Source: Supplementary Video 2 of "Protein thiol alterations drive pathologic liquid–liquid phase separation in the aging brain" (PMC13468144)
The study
The authors map chemical modifications of protein cysteines in mouse brain at different ages and in mice lacking CSE, an enzyme that makes hydrogen sulfide. They then test whether these modifications affect how proteins form condensates, including G3BP2, a protein that initiates stress granules.

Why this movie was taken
It tests the role of the single cysteine of G3BP2 and of CSE in living cells. Three panels, left to right: wild-type mouse embryonic fibroblasts (MEFs) expressing wild-type GFP-G3BP2; wild-type MEFs expressing a cysteine-to-serine mutant (labelled C76S in the frames, called C73S in the paper); CSE-/- MEFs expressing wild-type GFP-G3BP2. Orange to white is presumably GFP-G3BP2 in false colour; blue is presumably Hoechst 33342 (nuclei). Cells were treated with 500 µM sodium arsenite. Live laser scanning confocal; the methods give one image every 16 s for 20 min. No clock or scale bar is printed; when arsenite was added relative to the first frame is not stated.

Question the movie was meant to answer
How is GFP-G3BP2 distributed in the cell over time under arsenite, and does this differ between the three conditions?

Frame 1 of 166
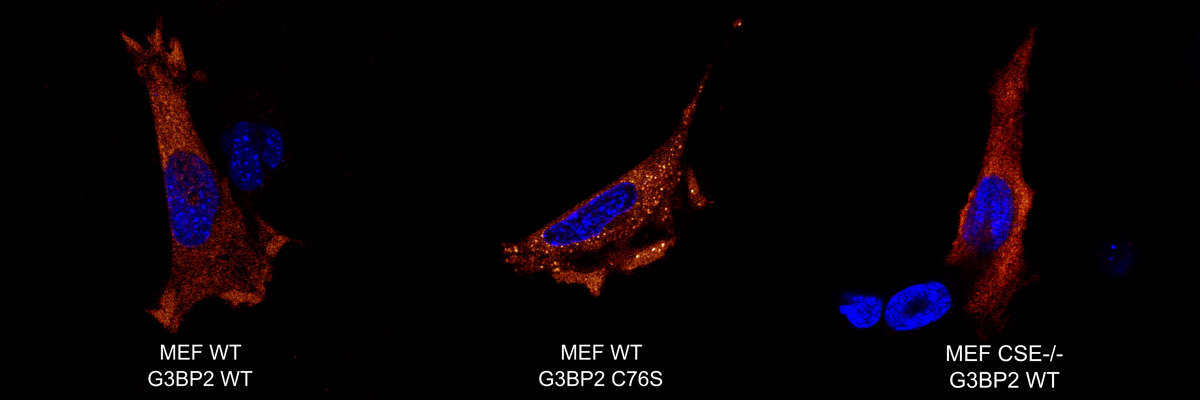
Each fibroblast carries GFP-G3BP2, a cytoplasmic RNA-binding protein that, in other work, dimerises through its NTF2-like domain and cross-links untranslated mRNA into stress granules. Arsenite normally triggers this through the kinase HRI, which phosphorylates eIF2α: initiation stalls, ribosomes run off, and the exposed mRNA gives G3BP many binding sites. The lone cysteine lies in the dimerising domain, and CSE-derived H2S could persulfidate it. The serine mutant removes that thiol, while CSE loss removes one H2S source, so the experiment asks whether either change alters how readily G3BP2 condenses.

At this moment the wild-type and CSE-/- cells hold G3BP2 mostly dispersed through the cytoplasm and largely out of the nucleus, with only fine grain and no distinct granules. The C76S cell differs already: its G3BP2 is gathered into many small foci around the nucleus, out into the long process and in the peripheral lamella, over a remaining diffuse pool. The mutant may therefore condense more easily, but because the arsenite timing is unknown, these foci could predate stress or be an early response. Higher expression could also seed them, and one expressing cell per condition cannot exclude that. Neighbours showing only nuclei probably lack the construct.

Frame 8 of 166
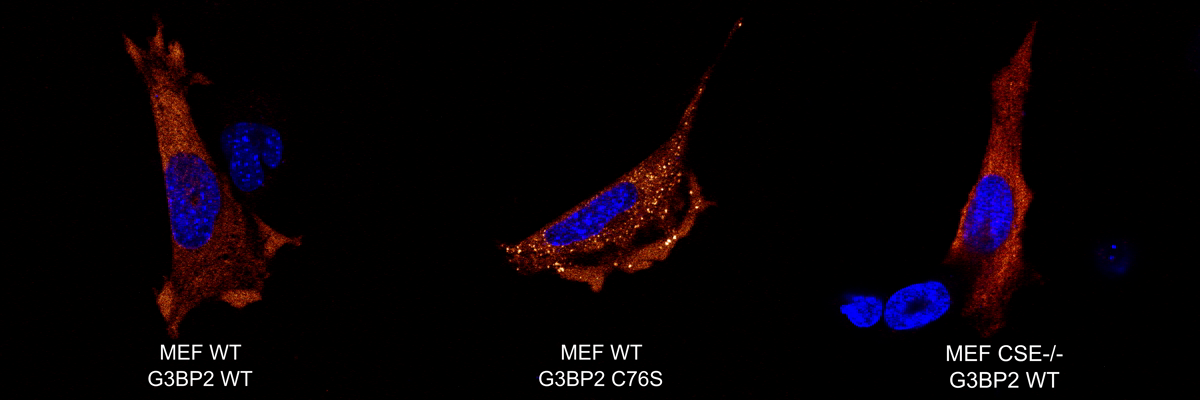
The C76S cell is actively condensing G3BP2. Its foci become brighter and more sharply set off from the cytoplasm beside the nucleus, in the base of the long process and along the peripheral lamella, where a few now sit almost touching. A substantial diffuse pool remains, so the foci are probably growing by recruiting dispersed G3BP2 and mRNA released from polysomes, perhaps with some merging, though no fusion is resolved here. This growth makes a purely static set of pre-existing aggregates less likely and fits an early arsenite response, but it doesn't exclude foci seeded before stress. The lamella also looks more continuous, so spreading or a small focus shift could sharpen some foci.

Wild-type G3BP2 stays dispersed in both the wild-type and CSE-/- cells, with no distinct granules. Losing CSE has therefore not reproduced the mutant's behaviour so far; expression level remains a possible reason for the mutant's lead.

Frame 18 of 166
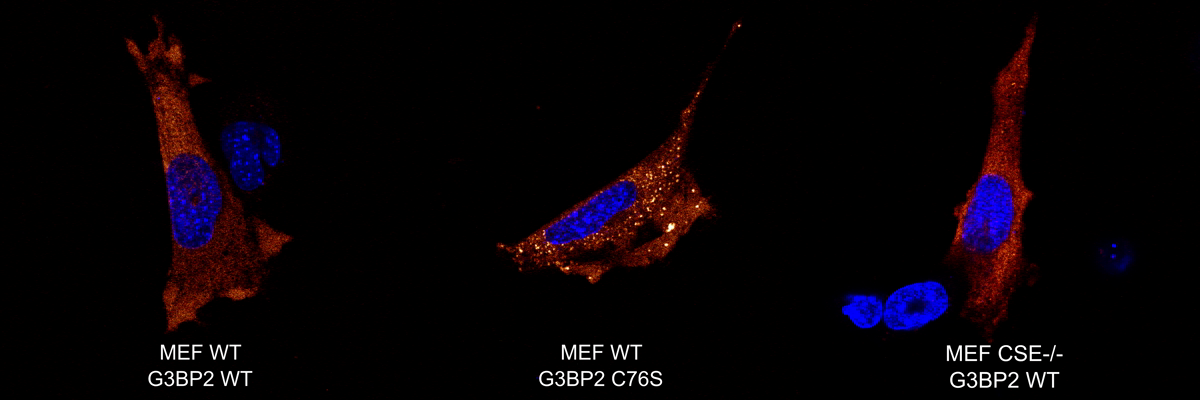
The C76S cell is now making larger condensates, apparently by coalescence as well as recruitment. In the peripheral lamella, the foci that sat almost touching crowd together and end as one larger, brighter, slightly lumpy body. This suggests G3BP2-RNA assemblies that can still stick and probably fuse, as stress granules do in other work, although tight clustering below the resolution limit would look similar. The lamella also thickens or shifts inward, closing much of the gap to the cell body, and this movement may have pushed the foci together. Most foci around the nucleus and in the process remain small and separate, so merging is local so far and a diffuse pool persists.

The wild-type cell still holds G3BP2 dispersed while its edge retracts slightly, so shape change alone does not produce granules there. The CSE-/- cell looks somewhat grainier beside the nucleus, possibly an early sign of assembly, but it has no clear granules yet.

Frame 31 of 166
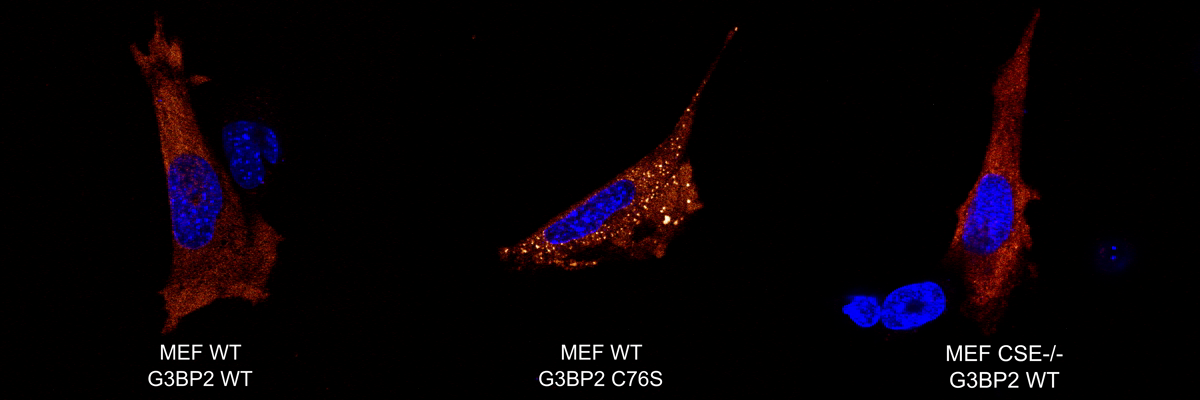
The C76S cell continues to concentrate G3BP2 into condensates as its margin pulls in. Foci between the nucleus and the long process become brighter and more distinct, consistent with continued recruitment and perhaps local merging, though a diffuse pool remains. The large body in the lamella persists and becomes somewhat more compact, but it stays lumpy, and small foci sit beside it without clearly joining. This suggests slow, partial coalescence, or a cluster of sticky granules, rather than rapid liquid-like fusion. The lamella is retracting and its lower border thinning, probably through altered adhesion or contractility, which would carry granules closer together.

Wild-type G3BP2 remains dispersed in the wild-type cell even as its lower edge reshapes and fills in between its protrusions. The CSE-/- cell also forms no distinct granules. Its earlier graininess has not progressed, which weakens my suggestion that it marked early assembly. So far only the mutant cell shows clear condensation.

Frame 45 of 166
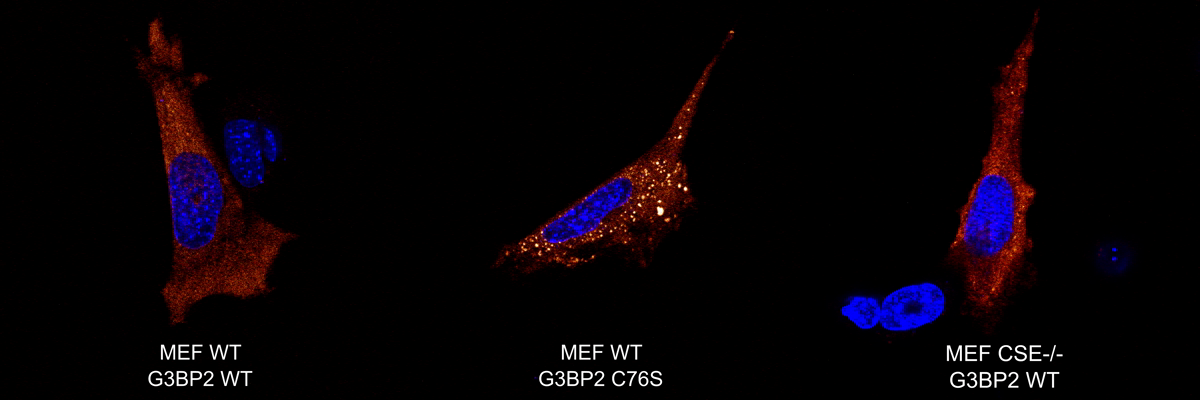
The CSE-/- cell now seems to be starting to condense wild-type G3BP2. Fine but distinct foci appear along its process and beside the nucleus, building gradually over the interval, while most of the protein stays dispersed. This revises my last note: its earlier graininess may have been an early stage of assembly after all. Newly nucleated G3BP2-mRNA clusters would look like this, and their appearance during the recording fits a stress response better than pre-existing aggregates. Cell narrowing could add some contrast.

The C76S cell is coarsening its condensates. Between the nucleus and the process, foci become larger and better separated, probably through merging and continued recruitment. The large lamellar body rounds into a smoother, more compact shape, suggesting slow internal rearrangement rather than a rigid clump. Its lower lamella keeps thinning.

The wild-type cell still keeps G3BP2 dispersed while reshaping its lower edge. Condensation so far ranks mutant, then CSE-/-, then wild type, in single cells.

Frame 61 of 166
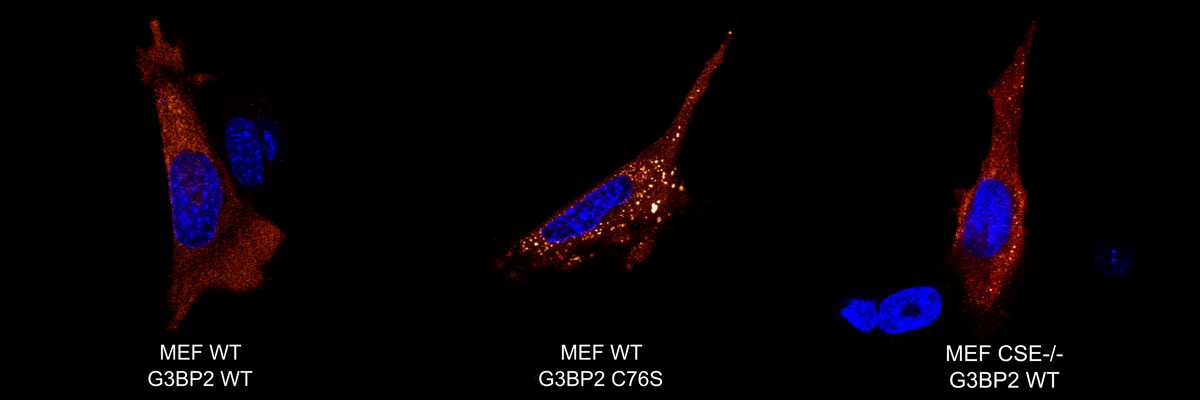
The CSE-/- cell is now clearly condensing wild-type G3BP2. Foci beside the nucleus and toward the cell's lower end brighten and stand out progressively, and a few sharpen along the process, so newly formed G3BP2-mRNA clusters are probably growing by drawing on the dispersed pool. The slight dimming between them does not show this by itself, because the cell's total signal falls about as much, probably through bleaching and shape change. The brightening is the better evidence, since bleaching would not brighten foci, although narrowing of the cell might concentrate some signal. Its foci remain smaller than the mutant's, so it seems to be at an earlier stage.

The C76S cell keeps its larger condensates while its withdrawn lower margin pushes out a small new flap. Dispersed G3BP2 fills this flap but almost no foci do, so soluble protein probably enters fresh cytoplasm more readily than condensates. Its large body looks elongated and lumpy again, so I overstated its rounding; slow or incomplete fusion fits better.

The wild-type cell retracts its lower edge, yet its G3BP2 stays dispersed, arguing against retraction alone producing foci.

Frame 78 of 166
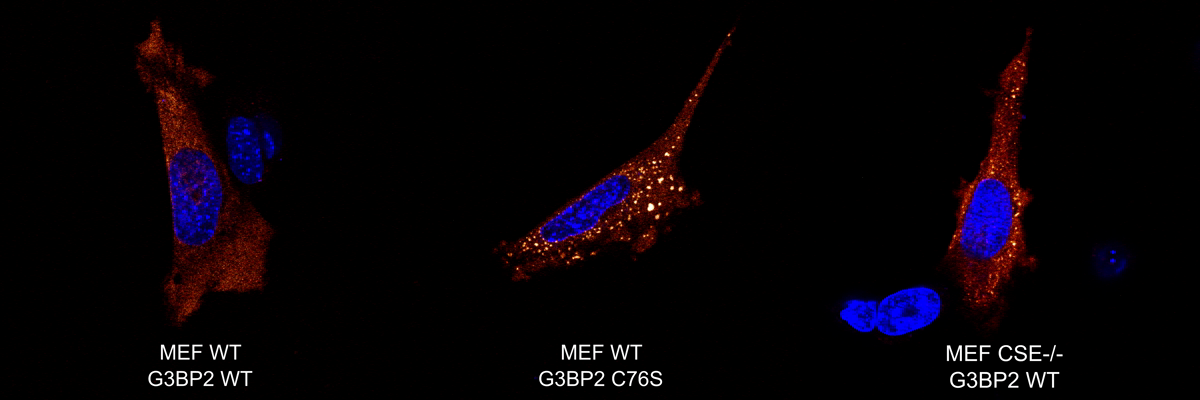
The CSE-/- cell has moved from nucleating G3BP2 condensates to growing them. Foci along one flank of the nucleus and near the tip of the process become larger and brighter step by step, and some beside the nucleus now look elongated or paired, as if neighbours are joining. Dispersed G3BP2 still fills the cytoplasm between them, so recruitment probably continues alongside early merging. The cell also pushes out small, irregular protrusions beside and below the nucleus, probably a cortical or adhesion response to arsenite; the foci grow well away from these too, so local crowding at the margin does not explain them.

The C76S cell changes more slowly. Its bright foci increase only a little, while its largest body draws its two lobes into a compact, nearly round shape. That suggests the joined granules can relax into one another, but over minutes rather than seconds. The flap below it pulls into a rounded lobe, and another flap pushes out briefly from the margin beside it.

The wild-type cell reshapes its lower lamella without a net loss of area and still forms no clear granules. The CSE-/- cell is thus approaching the mutant's state, consistent with loss of H2S-dependent protection of the cysteine, though this movie does not measure persulfidation.

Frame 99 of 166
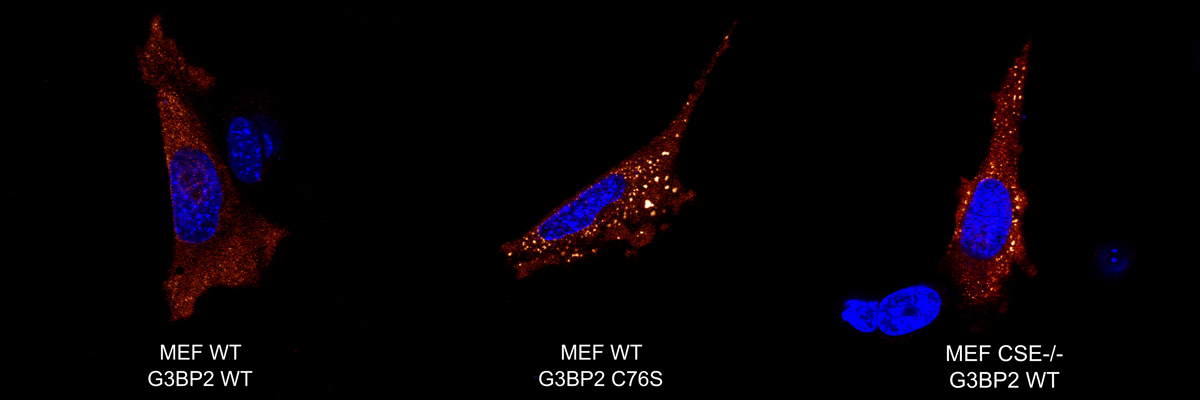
The wild-type cell now takes its first step toward condensation. A few small foci emerge at the end of its upper process and brighten over successive images, while G3BP2 above the nucleus and across the lower lamella turns gradually more speckled. The CSE-/- cell passed through similar graininess before making clear foci, so these are probably small G3BP2-mRNA clusters, delayed rather than blocked. The speckles in the cell body remain close to image noise, and fading signal would also look grainier, but it would not brighten the foci in the process. The lamella meanwhile extends a pointed protrusion, so this cell is still motile.

The CSE-/- cell keeps growing its condensates. Foci along the process become brighter and better separated, and those flanking the nucleus look rounder and more compact, consistent with continued recruitment and local merging.

The C76S cell is coarsening by a merger: a small granule that had stayed beside the largest body closes the gap and joins it, turning the nearly round body into a three-cornered one. The corner does not smooth out over the images that follow, so these condensates stick readily but seem to mix or relax slowly. Tight contact below the resolution limit could look similar.

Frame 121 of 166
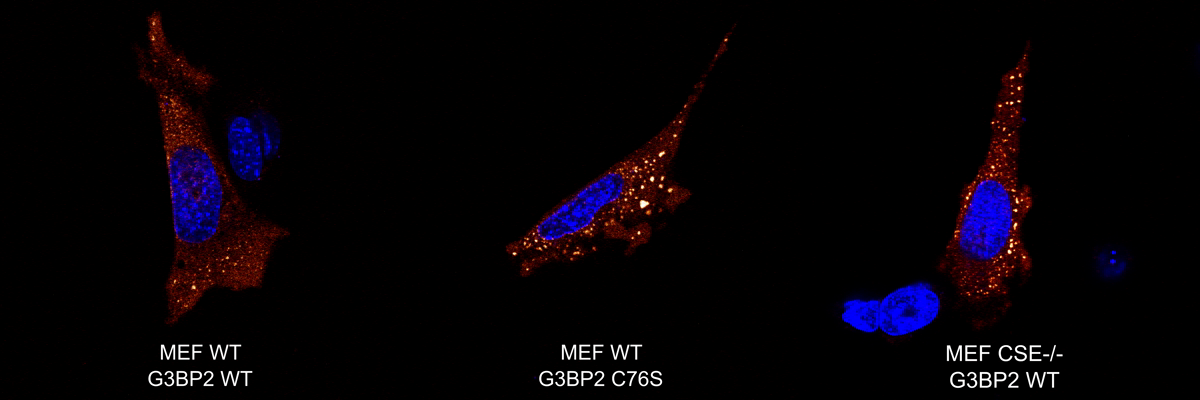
The wild-type cell is now condensing G3BP2 too, so the cysteine and CSE seem to delay assembly rather than prevent it. Distinct foci emerge in the lower lamella and persist while brightening, most clearly one near its lower tip, and the foci in the upper process grow as well. That persistence and growth make image noise or bleaching, which I left open for the speckles last time, an unlikely explanation. The lamella meanwhile fills in its lower edge with little net change in area, so retraction isn't squeezing the protein together. These are probably young G3BP2-mRNA clusters recruiting from a still large dispersed pool.

The CSE-/- cell continues to coarsen: foci along the process become larger and rounder, and many small ones now dot its lower end, so nucleation and growth overlap. It has about as many bright foci as the mutant, and a similar share of its G3BP2 signal lies in them, so it has caught up in extent despite its later start.

The C76S cell changes little. Its large condensates persist while a flap of dispersed G3BP2 pushes out beside them almost free of foci, suggesting its redistribution is nearing a plateau. The order of onset remains mutant, CSE-/-, then wild type, but it comes from single cells of unknown relative expression.

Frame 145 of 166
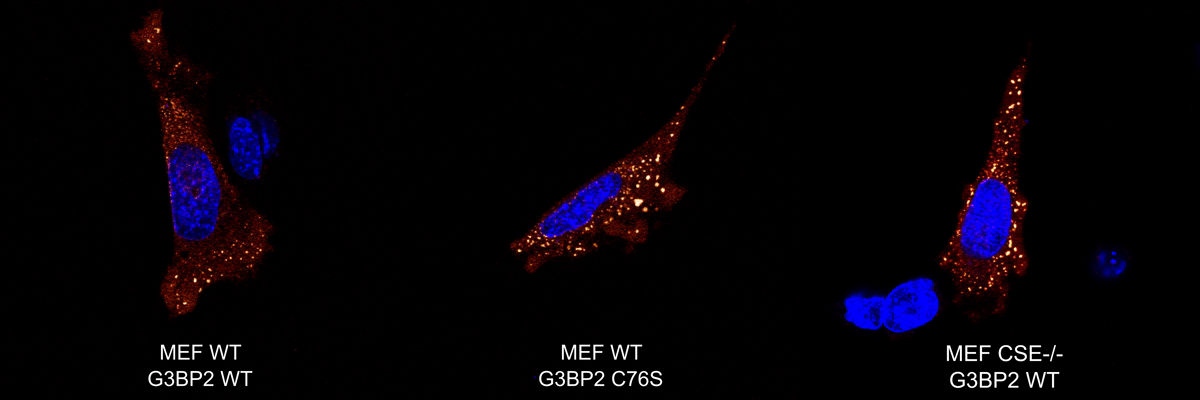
The wild-type cell has moved from nucleating G3BP2 condensates to growing them, the step the CSE-/- cell took much earlier. Foci multiply and brighten across the lower lamella and near the end of the upper process, and the share of signal held in them roughly doubles, so they are probably recruiting dispersed protein. The dispersed pool also dims, but by about as much as the whole cell, so bleaching or shape change probably causes most of that loss. The lamella now pulls in its pointed protrusion and rounds its lower tip, which could crowd some foci together. Several were there before this retraction, however, and others sharpen in the distant upper process, so crowding is not the main cause. Around the nucleus, G3BP2 is still only finely speckled, suggesting that assembly is uneven within the cell.

The CSE-/- cell now overtakes the mutant: condensates flanking the nucleus and in the lower cell body become larger and brighter, a few probably by merging with close neighbours, and they hold about a quarter of its signal against a fifth in the C76S cell. The C76S cell barely changes, supporting a near plateau. Earlier onset has therefore not meant greater final extent in these cells.

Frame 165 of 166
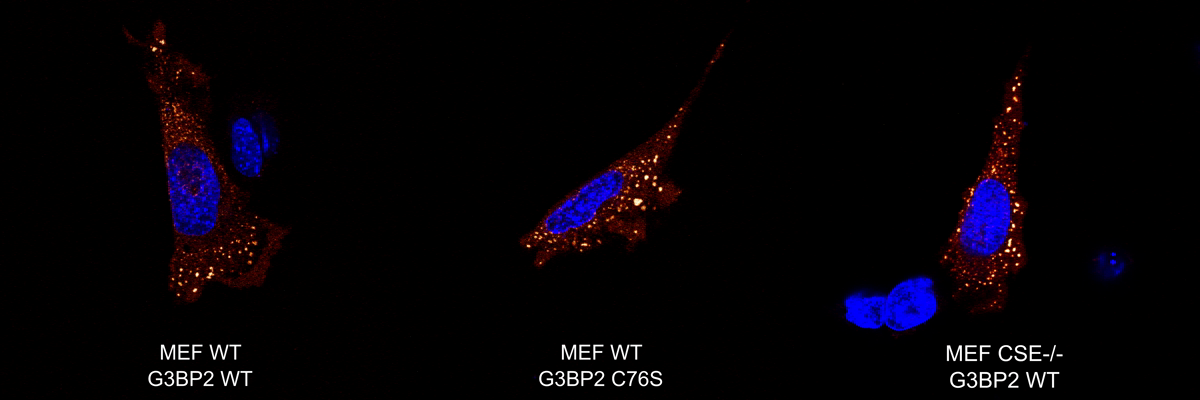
The wild-type cell keeps growing its G3BP2 condensates while part of the protein stays dispersed. Foci in the lower lamella become larger and brighter, and a few crowd together near the retracting lower tip, where contraction may be helping them meet; fusion isn't resolved. At the same time the cell pushes out a thin new sheet along the lamella's flank, which fills with dispersed G3BP2 but almost no foci, as the mutant's new flaps did. Soluble protein probably enters fresh cytoplasm freely, while condensates are too large or too tethered to follow, or the sheet may hold too little mRNA to nucleate them. Speckles above the nucleus coarsen only slightly, so assembly remains uneven.

The C76S and CSE-/- cells change little beyond small edge movements. Their condensates persist, and the share of signal in them hardly moves, suggesting that both are near a plateau, with the CSE-/- cell still holding more of its G3BP2 in foci than the mutant. The wild-type cell is narrowing the gap and has not levelled off, which supports a difference in onset rather than in ability to condense, though expression level and single cells still limit that conclusion.

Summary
G3BP2 normally disperses through the cytoplasm. In other work, arsenite stalls translation and exposes mRNA, which G3BP cross-links into stress granules. The file holds only 50 distinct images, each shown for three or four frames, so it lasts about 13 min at 16 s per image, or 20 min if it spans the whole stated recording; times below give both. The C76S cell already had foci at frame 1; they brightened until about frames 61 to 78 (5 to 6 or 7 to 9 min) and then changed slowly. The CSE-/- cell began dispersed, formed fine foci around frame 45 (3.5 or 5 min), matched the mutant by frame 121 (10 or 15 min) and then passed it in the share of signal held in foci. The wild-type cell stayed dispersed longest: small foci appeared at its process end and speckles elsewhere around frame 99 (8 or 12 min), clear foci by frame 121, and many bright ones at the end, still increasing. Total signal about halved in all three cells, and in the wild type it was already falling before foci formed, so dimming of the dispersed pool reflects bleaching and shape change as well as any recruitment; the growing foci are the firmer evidence. All three cells therefore condensed G3BP2, in a clear order of onset.

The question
Partly answered. Frame 1 shows G3BP2 dispersed in the wild-type and CSE-/- cells but punctate in the C76S cell. Frames 31 and 61 show the mutant's condensates growing and the CSE-/- cell starting, while wild type remains dispersed. Frames 121 and 165 show wild type following, with bright foci in all three. At the end about a quarter of the CSE-/- signal, a fifth of the mutant's and 15% of the wild type's lies in foci, so the order of onset is not the order of final extent. This fits a cysteine and CSE that restrain the start of condensation. A similar delay, with both cell lines reaching the same plateau, follows loss of the granule-initiating enzyme PARP10 [PMC12511761]. The cells' displayed G3BP2 brightness at frame 1 differs by less than a fifth, so gross overexpression of the mutant is not apparent, but display scaling may differ and expression is not measured. One expressing cell per condition and unknown arsenite timing also prevent attributing the difference to either factor. Persulfidation and granule identity are not measured, and the mutant's foci may predate stress.

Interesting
First, wild-type assembly is uneven: at frame 165 large foci fill the lower lamella and the process tip, while those above the nucleus are numerous but much finer. Local mRNA supply, cell thickness or signalling could set this. Moderately sure of the pattern; z-stacks with poly(A) RNA FISH and repeats would test it.

Second, newly extended cytoplasm contains dispersed G3BP2 but almost no foci, both in the wild-type cell's sheet at frame 165 and in flaps the mutant pushes out from about frame 51. Condensates may be excluded by size or tethering, or the new cytoplasm may lack mRNA. Fairly sure of the pattern, unsure of the cause; tracking granules with an mRNA label, and actin or microtubule drugs, would separate these.

Third, the mutant's largest body can merge but relaxes slowly. It formed from several granules by frame 18, became nearly round only by about frame 78 (5 or 7 min later), then took in a small neighbour at about frame 88 and stayed three-cornered to the end (6 or 9 min). Its material may be viscous, or the granules may touch without fully mixing. Moderately sure of the shapes, unsure of the material because the body is small and saturated; FRAP, super-resolution imaging and arsenite washout, compared with size-matched wild-type granules, would tell whether cysteine loss changes fluidity.

